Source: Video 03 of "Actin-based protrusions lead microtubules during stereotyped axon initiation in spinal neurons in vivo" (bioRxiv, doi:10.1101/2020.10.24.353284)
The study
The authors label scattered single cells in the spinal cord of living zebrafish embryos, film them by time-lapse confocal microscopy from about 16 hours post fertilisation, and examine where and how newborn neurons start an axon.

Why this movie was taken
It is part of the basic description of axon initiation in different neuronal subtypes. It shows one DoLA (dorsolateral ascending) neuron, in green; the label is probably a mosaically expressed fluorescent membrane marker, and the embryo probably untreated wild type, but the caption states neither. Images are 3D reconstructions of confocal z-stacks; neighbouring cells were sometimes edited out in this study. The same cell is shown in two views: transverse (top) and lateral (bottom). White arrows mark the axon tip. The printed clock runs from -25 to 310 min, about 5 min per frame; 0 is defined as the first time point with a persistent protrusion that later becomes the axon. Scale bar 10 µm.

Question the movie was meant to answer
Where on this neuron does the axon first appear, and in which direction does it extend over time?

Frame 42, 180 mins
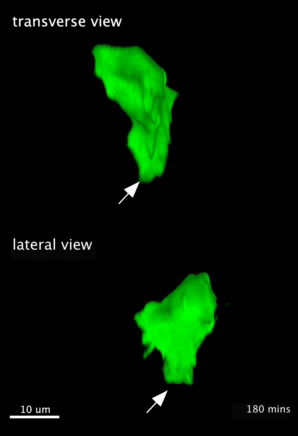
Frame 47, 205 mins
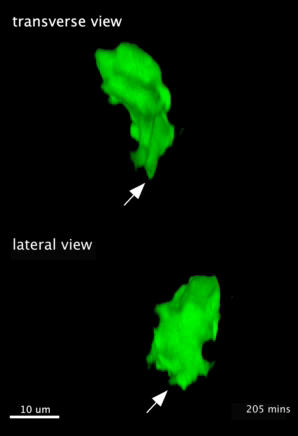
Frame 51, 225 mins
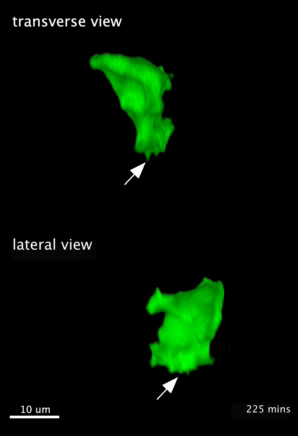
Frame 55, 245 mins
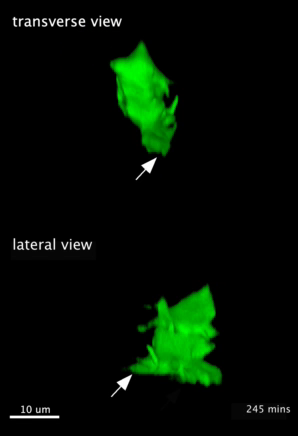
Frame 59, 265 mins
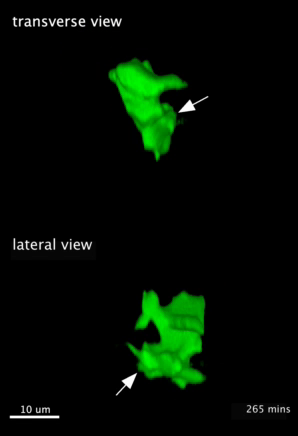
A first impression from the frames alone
The ventral stalk is largely reabsorbed before growth, and the growing axon may be a new branch of the ventral region rather than an extension of the protrusion marked at time 0. Seen: a distinct ventral stalk is present at 35-110 min, but by 220-240 min the lateral view shows a block-like cell with a broad toothed base and no recognisable neurite. At 245 min the marked lateral tip jumps to a rostral corner. From 265 min the transverse marker sits on the side of the outgrowth, while the ventral point below it persists to 310 min. Inference: what persists from time 0 may be a permissive ventral zone rather than one neurite. The zone would keep re-making protrusions until one escapes at a new site and angle, so 'nascent axon' and 'growing axon' need not be the same structure. This bears directly on the definition of time 0.

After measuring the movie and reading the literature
Axon's first stalk broadens before sideways growth
In the one neuron of this type on film, the narrow downward process marked as the first axon broadens into a sheet, and the lasting axon then grows out forwards from one corner of that sheet while a downward point stays behind; whether it is the same process or a new one cannot be told.

The deciding test cannot be run: nothing here traces the early process's membrane, and only one DoLA cell is filmed. What follows is n = 1.

A DoLA neuron sends its axon along the cord towards the head, yet the authors mark its first axonal protrusion pointing down. Does that protrusion become the axon?

What is seen. In lateral view the stalk is narrow at 20-90 min (ventral width 5.7-5.9 um). It broadens at 95-145, partly narrows again, then reaches 11.5 um at 220-240, when the ratio to upper-cell width is 0.83. The first reader's block-like cell is real. 'Largely reabsorbed' is too strong: in transverse view a tapered ventral process persists, 6.7 um thick, and whole-cell height falls only 10-15% between 185-215 and 220-240 min. The larger fall, in both views, comes with rostral growth. Stalk length itself was not measured. The two views' height ratio drifts from 0.82 to 1.26 and back, so tissue roll or a changed viewpoint contributes, and dimming was not measured. A pure turn about the long axis should trade width between views, but both widths rise from 65-90 min.

How the axon leaves. At 245 min the rostral edge jumps 4.9 um in one frame while the base also reaches caudally. It hovers until 270, then extends 8.6 um in 15 min. A ventral point remains to 310. From 245 to 260 the two views' arrows mark different places. A smooth bend of one tip is unlikely, but a separate branch is not shown, because the ventral process is continuous in every frame viewed. I favour remodelling of one domain (about 60%) over a new branch (15-20%). The mechanism is untested.

Time zero. Fig 1F '0h' matches movie clock 75 min by eye, in both views, and '4h' matches 310 min. On either clock the wait before sustained rostral growth, about 200 or 275 min, exceeds the roughly 30 min pause in the text and the 15-45 min plotted pauses. This is the firmest support for the reader's worry, for this cell only.

Generality. By eye 0 of 5 other movies shows such broadening, but none is presented as DoLA or has a lateral view, and one ends before growth. The index in Video 02 was too variable to serve as a control.

Literature. The preprint says the growth cone turned, the journal version that the axon turned. The nearest case opened is a retinal cell whose process retracts and whose axon sprouts at a laminin bead; Rohon-Beard neurites also compete. What is left as new is one descriptive case.

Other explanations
(1) New axonal branch from a ventral zone, marked stalk lost (about 15-20%). For: lateral outline lost, side origin, ventral point left, arrows diverge 245-260. Against: ventral process never seen absent; the transverse view keeps a taper; no membrane tracing.
(2) Rendering, roll, dimming or cell editing makes most of the apparent broadening (about 15%). For: view height ratio drifts; the later cell is dimmer by eye and bleaching was not measured; Methods admit editing. Against: two thresholds agree; a pure turn about the dorsoventral axis should trade width between views, yet both widths rise from 65-90 to 220-240; height falls in both views.
(3) One tip bends rostrally (about 5-10%). For: authors' description. Against: rostral edge and ventral point coexist from 245.
(4) A staging choice, compatible with all: Fig 1F '0h' matches movie clock 75 min by eye, so the authors' zero for this cell is not fixed.

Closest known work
Nearest opened: PMC3087191 (passages). A retinal ganglion cell touches a laminin bead midway along its basal process; the distal part retracts, short neurites appear at the contact and the growth cone sprouts there. Same: an existing process is remodelled and the axon leaves from another point. Differs: retina, implanted bead. Left as new: only a description of such remodelling in one DoLA cell.
PMC9638849 (opened, passages): journal version, same claim; remodelling not described in passages read.
PMC3121664 (opened, passages): Rohon-Beard cells, 24% (n = 21) start several neurites and all but one retract; 60% (n = 47) of peripheral axons branch from a central axon. Differs: cell type, later second axon.
PMC2278142 (opened, passages): wild-type nucMLF growth cones retract and redirect; full retraction with a new axon opposite only after TAG-1 knockdown.
PMC6584357 and PMC13538037: search openings only, not opened. No DoLA stalk remodelling found in 5 searches.

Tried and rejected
Stalk index in Video 02 (transverse only) is noisy, 0.19-0.71, is 0.71 at 0 min and rises to 0.61 at 180 min, and the cell touches the measuring limit; so it is no clean negative control and shows the index alone is not specific. By eye its ventral process persists and lengthens. 'Stalk fully reabsorbed' rejected: transverse view keeps a thin ventral process. My first wording, 'transverse thickness unchanged' and 'gradual', narrowed: thickness rose 46% before 180 min and the lateral course reversed once. Pure rotation about the dorsoventral axis disfavoured because both widths rise. A smooth single-tip bend disfavoured. Shared time 0 between movie and Fig 1F rejected by visual match. Not done: bleaching, duplicate-frame and stalk-length measurements. A faint ghost arrow at 245 min fits video compression.

